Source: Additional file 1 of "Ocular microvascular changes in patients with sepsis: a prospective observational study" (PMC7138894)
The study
The authors film the small blood vessels of the conjunctiva, and photograph those of the retina, in intensive care patients with sepsis or septic shock. They compare the patients' conjunctiva with that of age-matched healthy volunteers, and follow survivors and non-survivors over 24 h.

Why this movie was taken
It is the example from a healthy volunteer, untreated and without reported eye disease. A handheld incident dark field (IDF) video microscope images the conjunctiva; the protocol uses the nasal side, with the nose as a rest for the operator's hand. There is no dye: green light (530 nm) is absorbed by haemoglobin, so red blood cells look black or grey. Vessel walls are not seen; a vessel shows only where it holds red cells. Eye movements can cause motion artefacts. Single greyscale panel, exported from the device at 2208 × 1648 pixels. Frame interval and scale are not given; the study counts vessels under 20 µm as small.

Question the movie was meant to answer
What do the density of conjunctival vessels and the flow of red cells in them (absent, intermittent, sluggish or continuous) look like in a healthy person?

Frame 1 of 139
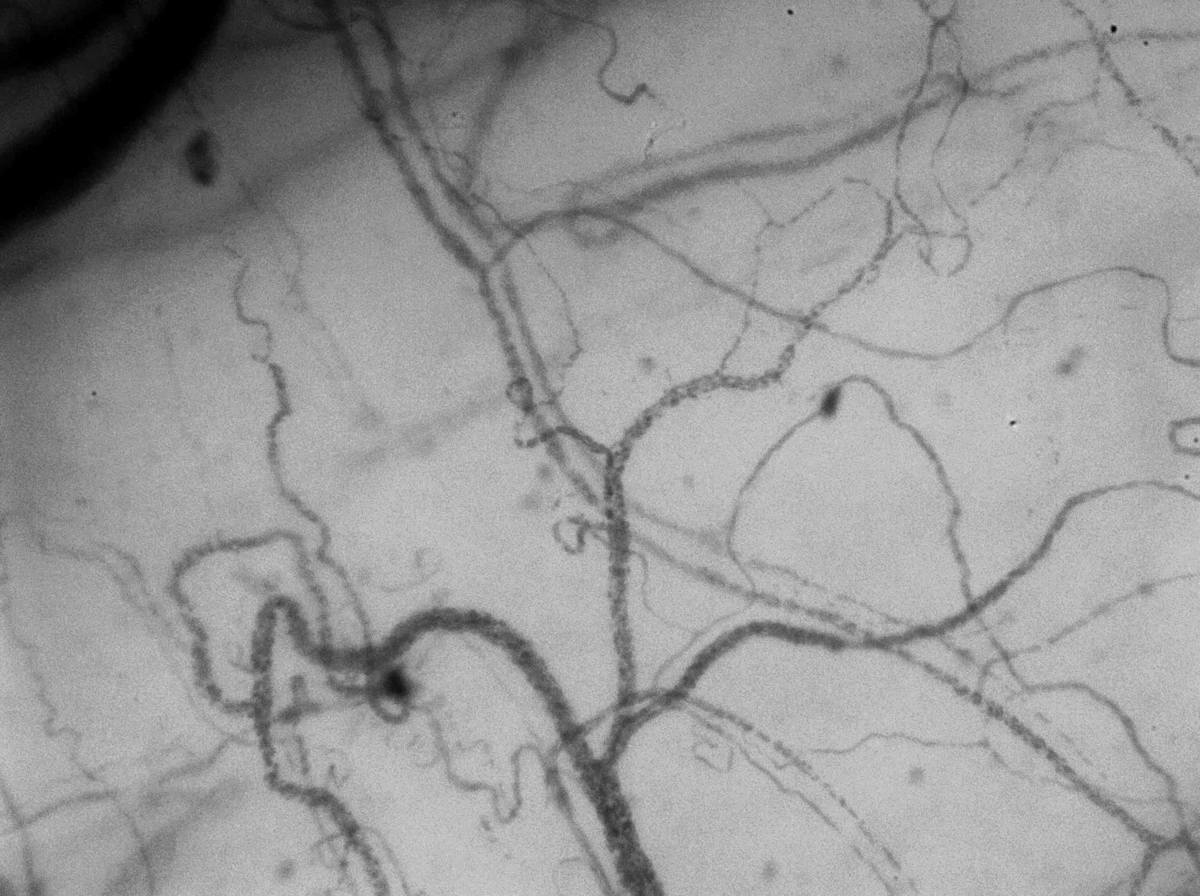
The conjunctiva is a thin, transparent membrane over the white sclera, fed by arterioles that branch into capillaries and drained by venules. Its red cells carry oxygen through this network. Because their haemoglobin absorbs the green light against the bright, scattering sclera, each vessel is mapped by the cells inside it, and a plasma-filled or empty capillary would be missed. Sepsis is thought to disturb such small-vessel perfusion; this healthy volunteer supplies the reference for vessel density and red-cell flow.

The network is well filled in this frame. Fine, sometimes coiled vessels and broader branches join a thick, densely packed trunk, probably a collecting venule, although direction of flow must confirm that. The branch rising from the trunk has a grainy column, showing closely packed red cells or small aggregates, whereas several thin vessels are beaded or broken, consistent with cells separated by plasma. Such gaps do not by themselves mean poor flow. Blurred, wider bands probably belong to deeper conjunctival or episcleral vessels outside the focal plane. The dark knots on a fine loop and beside the trunk's tortuous tributary could be local dilatations, vessel turns seen end-on or pigment. One frame establishes filling, but cannot yet tell continuous flow from stasis.

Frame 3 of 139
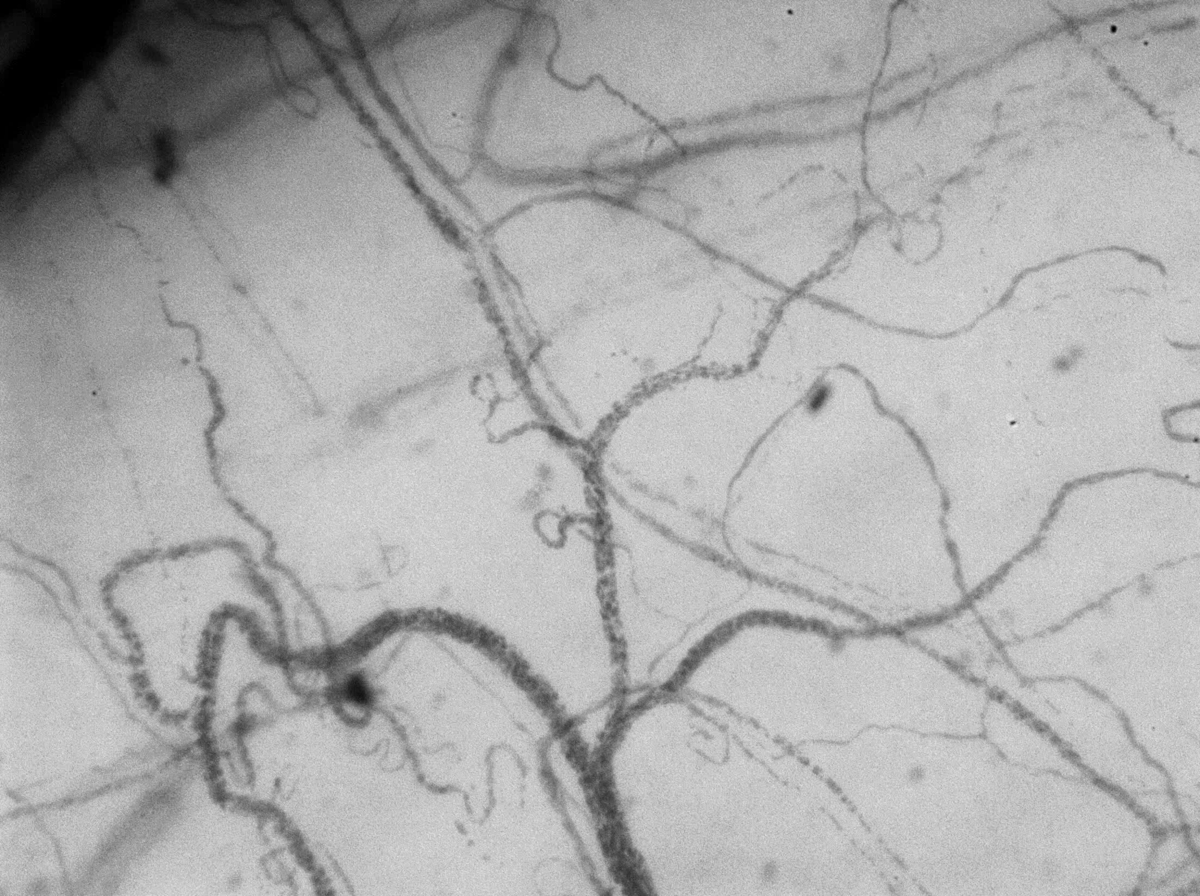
The conjunctiva is sliding and deforming over the deeper tissue while its vessels remain well filled. The tortuous tributary moves away from the nearly stationary collecting trunk, so the membrane between them appears stretched, which its loose attachment to the sclera would allow. Eye movement or pressure from the probe probably causes this. The blurred, wide vessels shift differently from the sharp network: a fine branch that seemed to join one now separates from it and crosses it, supporting the earlier view that they lie deeper.

Red cells redistribute within the grainy columns and beaded vessels, suggesting flow, but no cell or gap can be followed well enough to give speed or direction. The fine link above the grainy branch fades, through plasma filling or loss of focus. The dark knot on the fine loop now sits slightly off its limb, favouring pigment or another depth over a dilatation. The knot beside the tortuous tributary moves with its small loop and remains ambiguous.

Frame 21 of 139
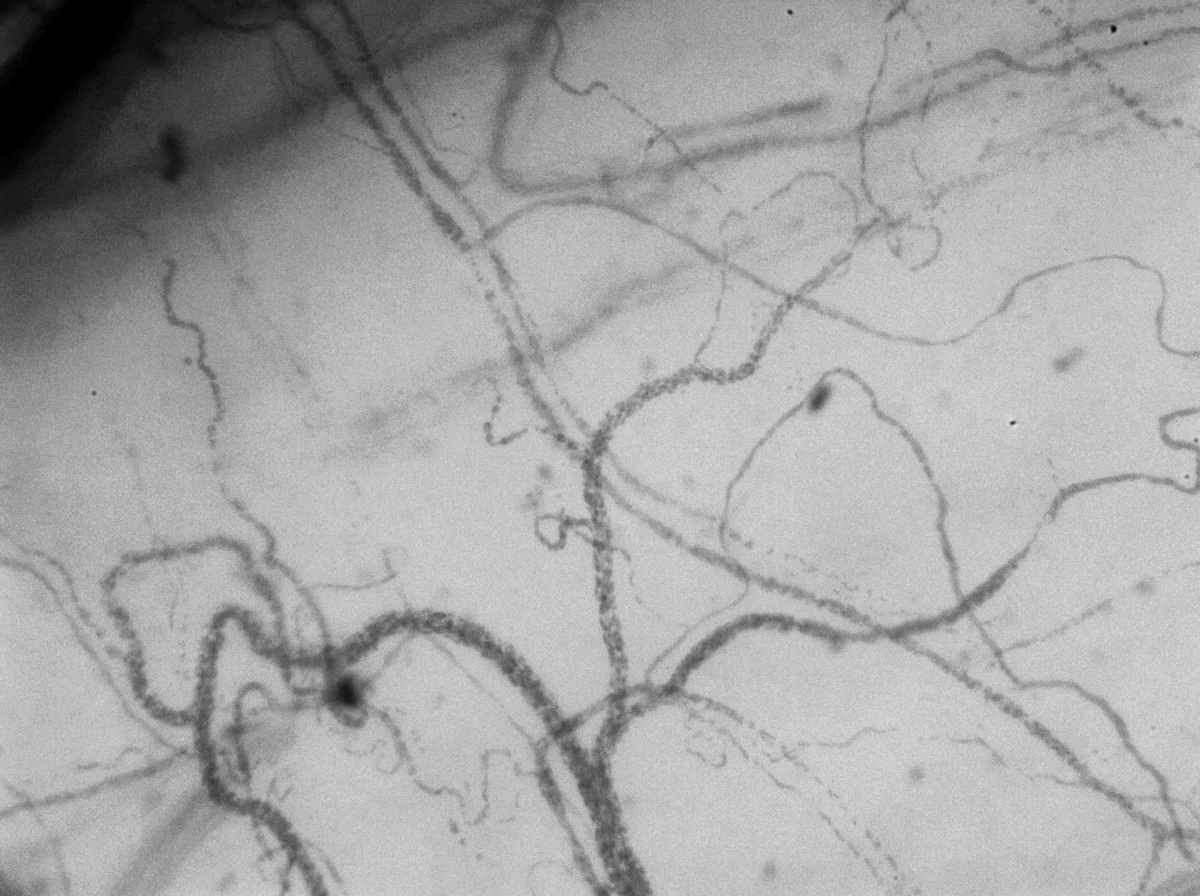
Red cells are moving through the thin, winding vessel above the tortuous tributary, and here direction can be read. A plasma gap advances along it toward the tributary and passes a fixed spot beside the wall, with one cell train retreating ahead and another filling in behind. This vessel therefore probably feeds the tributary and trunk, supporting a venous role for both. Its broken column keeps moving, so the gap reflects uneven cell delivery rather than stasis.

The large far-side loop runs much faster. Cell fronts sweep into it from the arching vessel beside the paired vessels, and three short plasma gaps race down its outgoing limb toward the trunk. A train from the hooked vessel reaches its fork and divides, refilling both the fine link above the grainy branch and the arch beside it, so cell sharing at branch points does produce such swings here. Another gap runs from the fine loop's apex down its far limb, while the dark knot stays behind. The coil and one paired vessel, below the arching vessel, lose cells.

In the thinner column of the wide deep band, cells creep toward the paired vessels, then almost stop for about six frames before the end. The trunk stays densely filled, presumably because it pools many inputs.

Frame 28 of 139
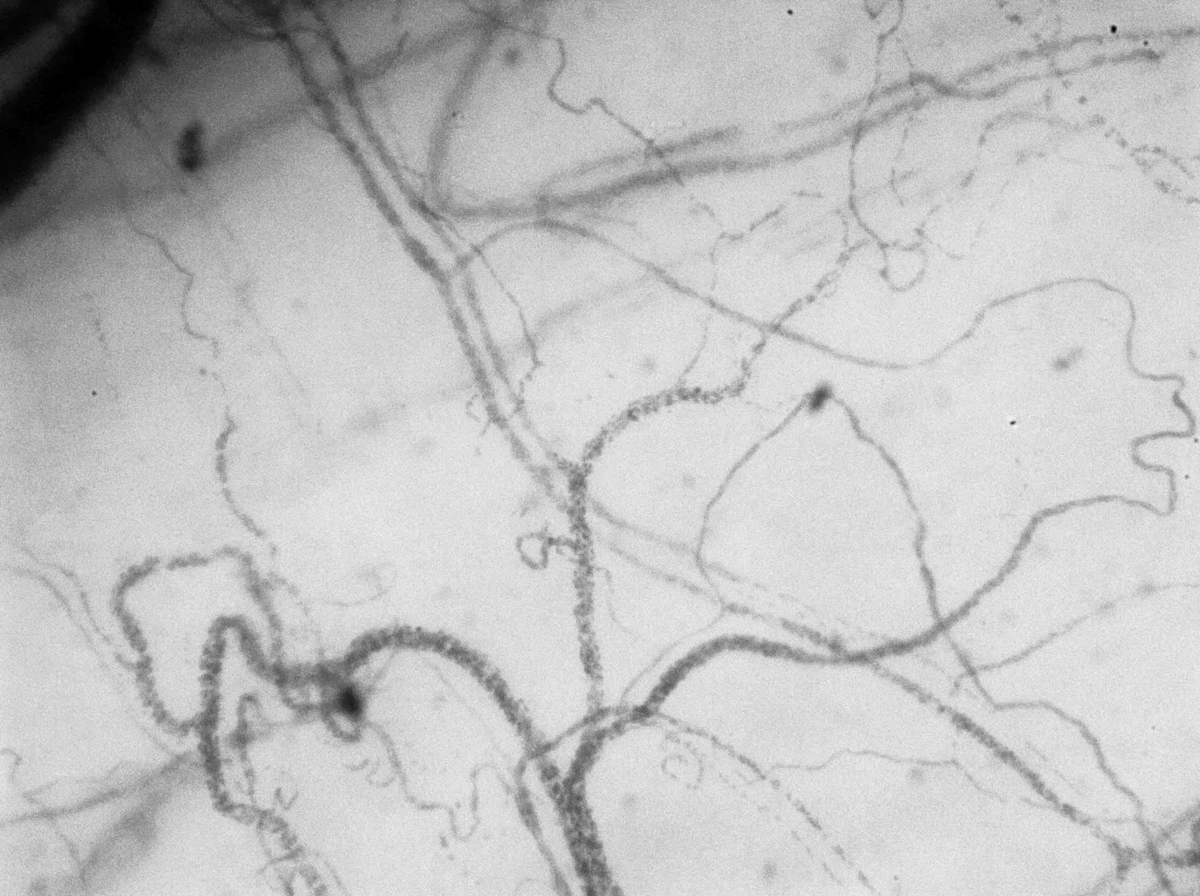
Red cells keep moving through the thin winding vessel toward the tortuous tributary. The dense train has now drawn its tail past the fixed spot beside the wall, leaving a short plasma gap, and a finer column follows behind it. The vessel's final stretch, filled before, is now faint, as expected if the plasma ahead of the train has reached the junction. Flow here persists with uneven cell delivery, not arrest.

Cells also thin out in the upstream part of the grainy branch, now beaded and broken, while its lower part and the trunk stay filled. Branch-point partitioning could again explain this, though focus contributes to the change in texture. The paired vessel below the arching vessel has refilled.

The conjunctiva slid abruptly mid-interval, probably with an eye movement, then partly recoiled without visibly stopping flow. The loop slipped clear of its dark knot, which stayed fixed in the image, so the knot is probably debris on the probe or the eye's surface rather than pigment in the conjunctiva. The knot beside the tributary still travels with the tissue.

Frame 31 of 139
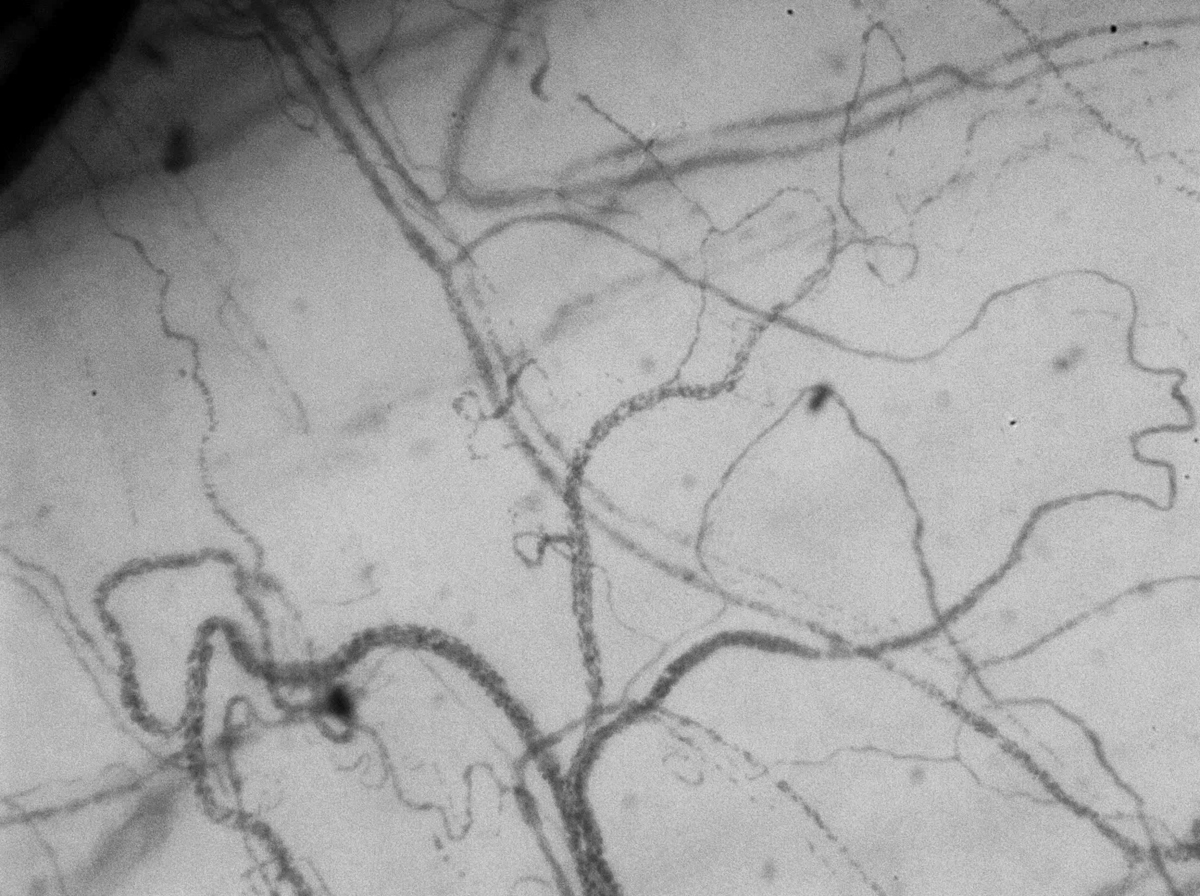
Red cells refill the thin winding vessel above the tortuous tributary. Finely beaded cells advance past the fixed spot and occupy the plasma gap, while the denser train ahead passes toward the tributary. The column is now nearly continuous, so that gap was a passing fluctuation in cell supply. The gap advances by roughly 15–25 µm per frame, taking the usual pixel size of an IDF camera with this frame format. At that camera's usual 25 frames per second (PMC12765483) this would be about 0.4–0.6 mm/s, close to the 0.49 mm/s mean in healthy conjunctival venules (PMC6451216), though the frame rate of this clip is not stated.

In the thin vessel running down to the fine link above the grainy branch, a plasma gap opens behind one train and travels toward the link, with a compact train following. The link's arch and the beaded upstream part of the grainy branch also look more continuous, consistent with cells arriving there, although sharper focus probably contributes.

Beside the trunk's grainy branch, the thin vessel along the paired vessels loses its upper column as its lower end and adjoining coil darken, probably as a train passes through. The large trunk stays filled throughout.

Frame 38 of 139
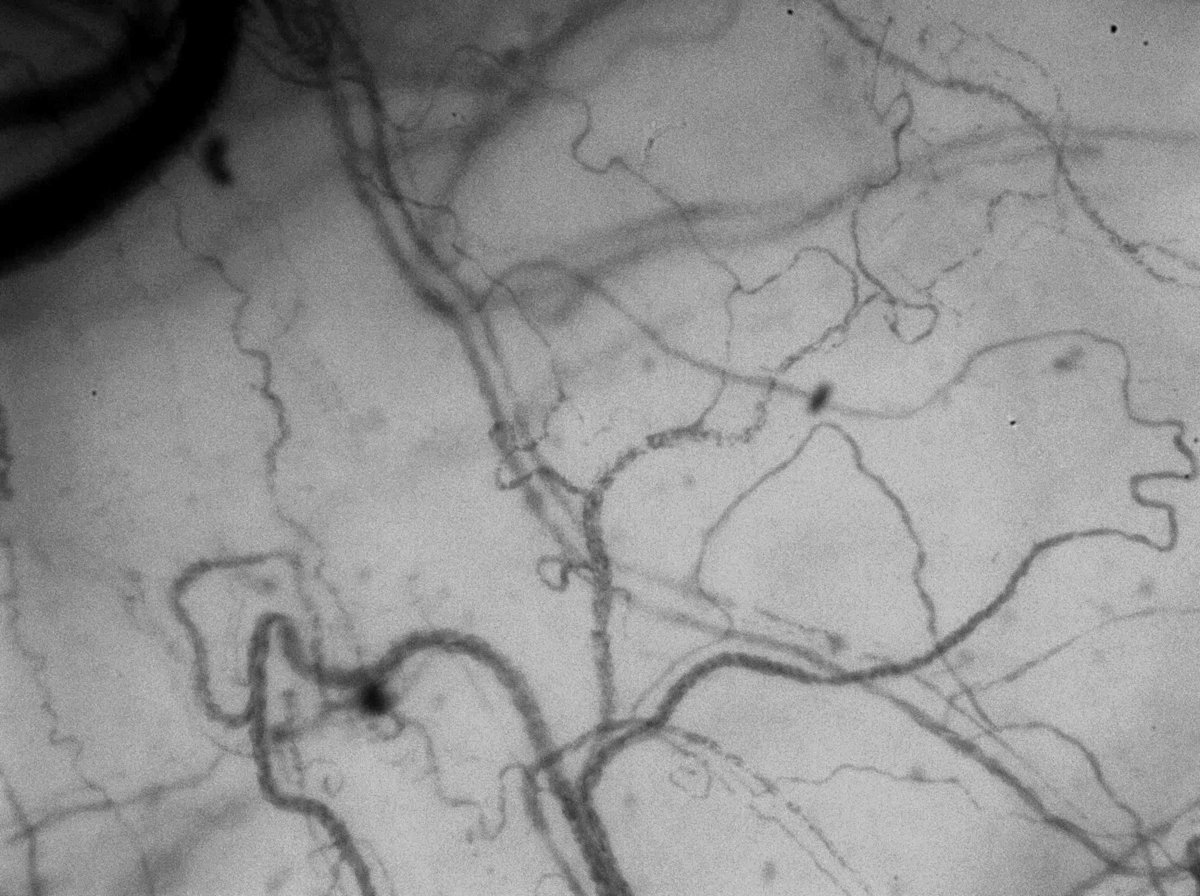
Red cells keep moving through the small vessels even as the conjunctiva is compressed. Late in the interval the tissue around the tortuous tributary slides toward the nearly stationary trunk, reversing the earlier stretch, probably because the eye turned against the probe. The trunk and tributary stay filled; their lost grain coincides with this motion, so it need not mean faster flow.

The coil on the paired vessels now shows where its cells go. Its dark upper limb empties, then a short vessel from the coil to the grainy branch fills, so the train noted before has probably drained there. That supports a collecting, venular role for this branch. Above the fine link, a new train grows out of the hooked segment, closes the gap and divides again at the fork, its cells entering both the link and the arch. The winding vessel receives another dense column, but its last stretch is faint again, so its supply stays uneven.

The loop's knot, still fixed, now overlies another vessel, confirming debris.

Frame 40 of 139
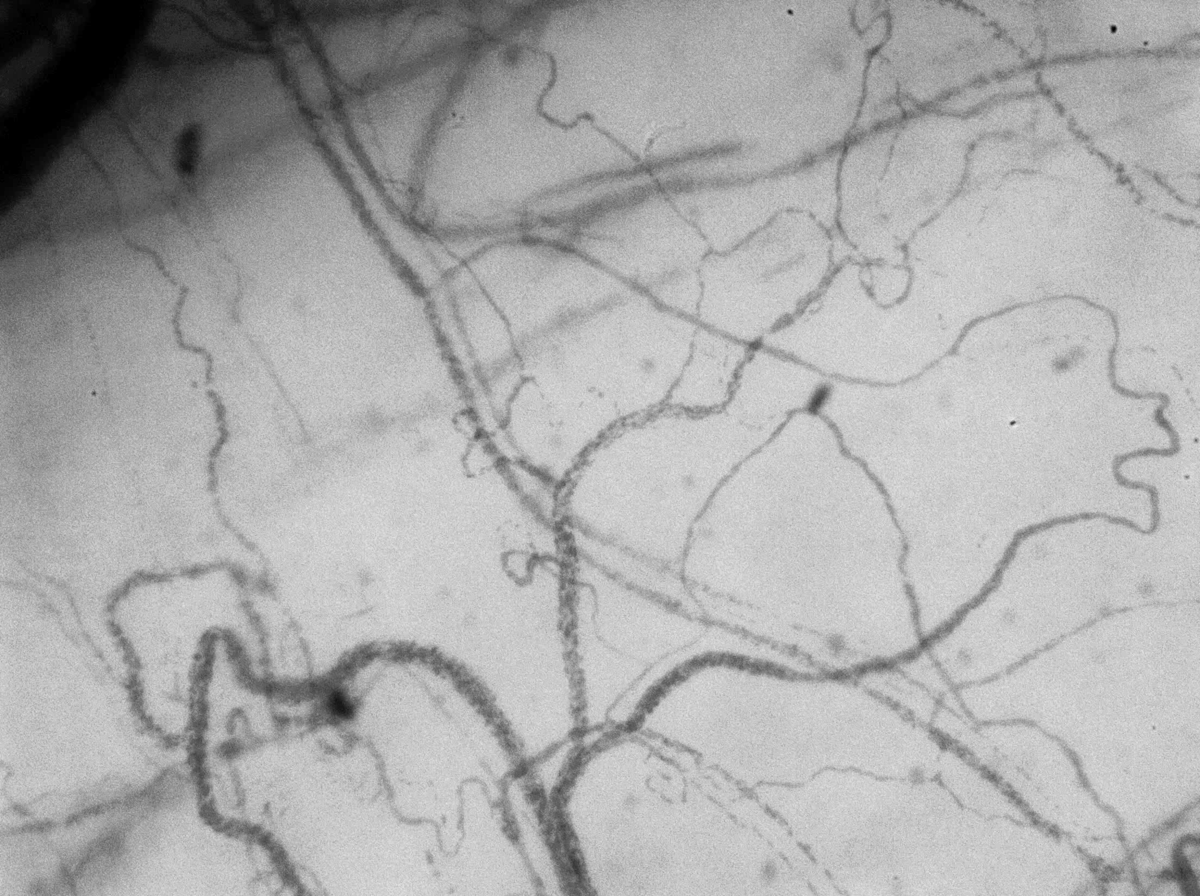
The conjunctiva stretches again while its red-cell columns remain well filled. The tortuous tributary slides away from the trunk, reversing the recent compression, and the upper network moves away too; the tissue near the trunk shifts less. This is consistent with an elastic, loosely tethered membrane recoiling or being dragged again by the eye or probe, and the loop's return beneath the fixed debris comes from the same slide.

Grain reappears in the tributary and trunk as the image sharpens, so its earlier loss was probably motion or focus blur rather than a change in flow. Above the fine link, the upstream grainy branch goes from broken to nearly continuous, as if cells are refilling it, although focus could exaggerate this. The winding vessel keeps its dense column, with a small gap behind it and a thin thread of cells now in its last stretch, so cell supply there remains uneven. No small-vessel column visibly empties because of the stretch.

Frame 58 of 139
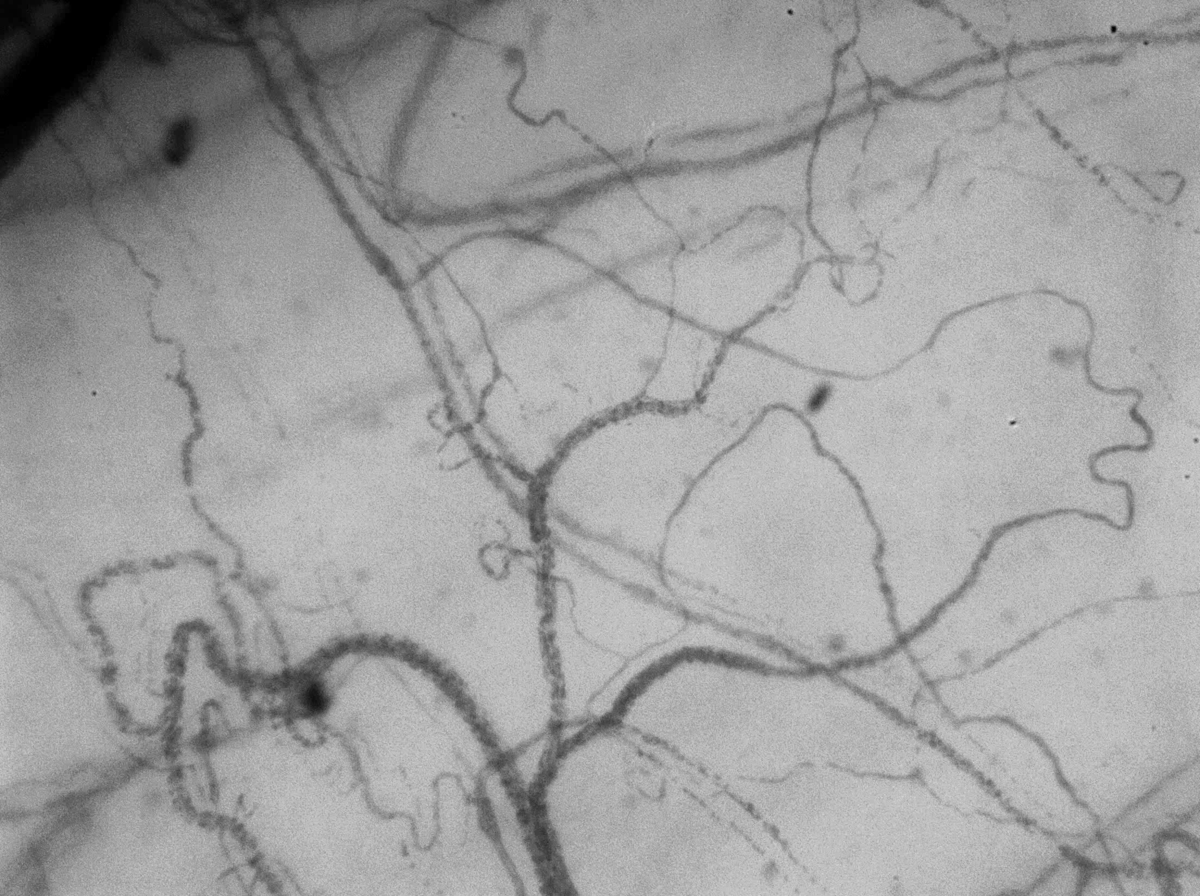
A dense train of red cells travels the length of the grainy branch toward the trunk, the most direct evidence so far that this branch collects blood. The pack that had begun to fill its upstream part moves past the fine link's entry and reaches the stretch beside the coil's outlet before the late lurch, at about 35–40 µm per frame by this camera format's usual pixel size.

Red-cell delivery to the winding vessel rises and then thins while flow continues. A dense, almost unbroken column gives way to a thin, broken upstream stretch, and the compact train now lies nearer the tributary with its tail at the fixed spot.

One of the paired vessels also changes. Just below the arching vessel that joins it, its column becomes sparse and beaded, the tail of the dense column retreats away from the junction, and cells then refill it. Flow therefore runs away from the junction here, while the arching vessel stays filled. With the arching vessel feeding the far-side loop, the paired vessel appears to divide, as an arteriole would, and to share its cells unevenly.

Late on, the tributary lurches toward the trunk and springs back, probably with an eye movement. The winding vessel's thinning outlasts that blur, favouring real cell loss.

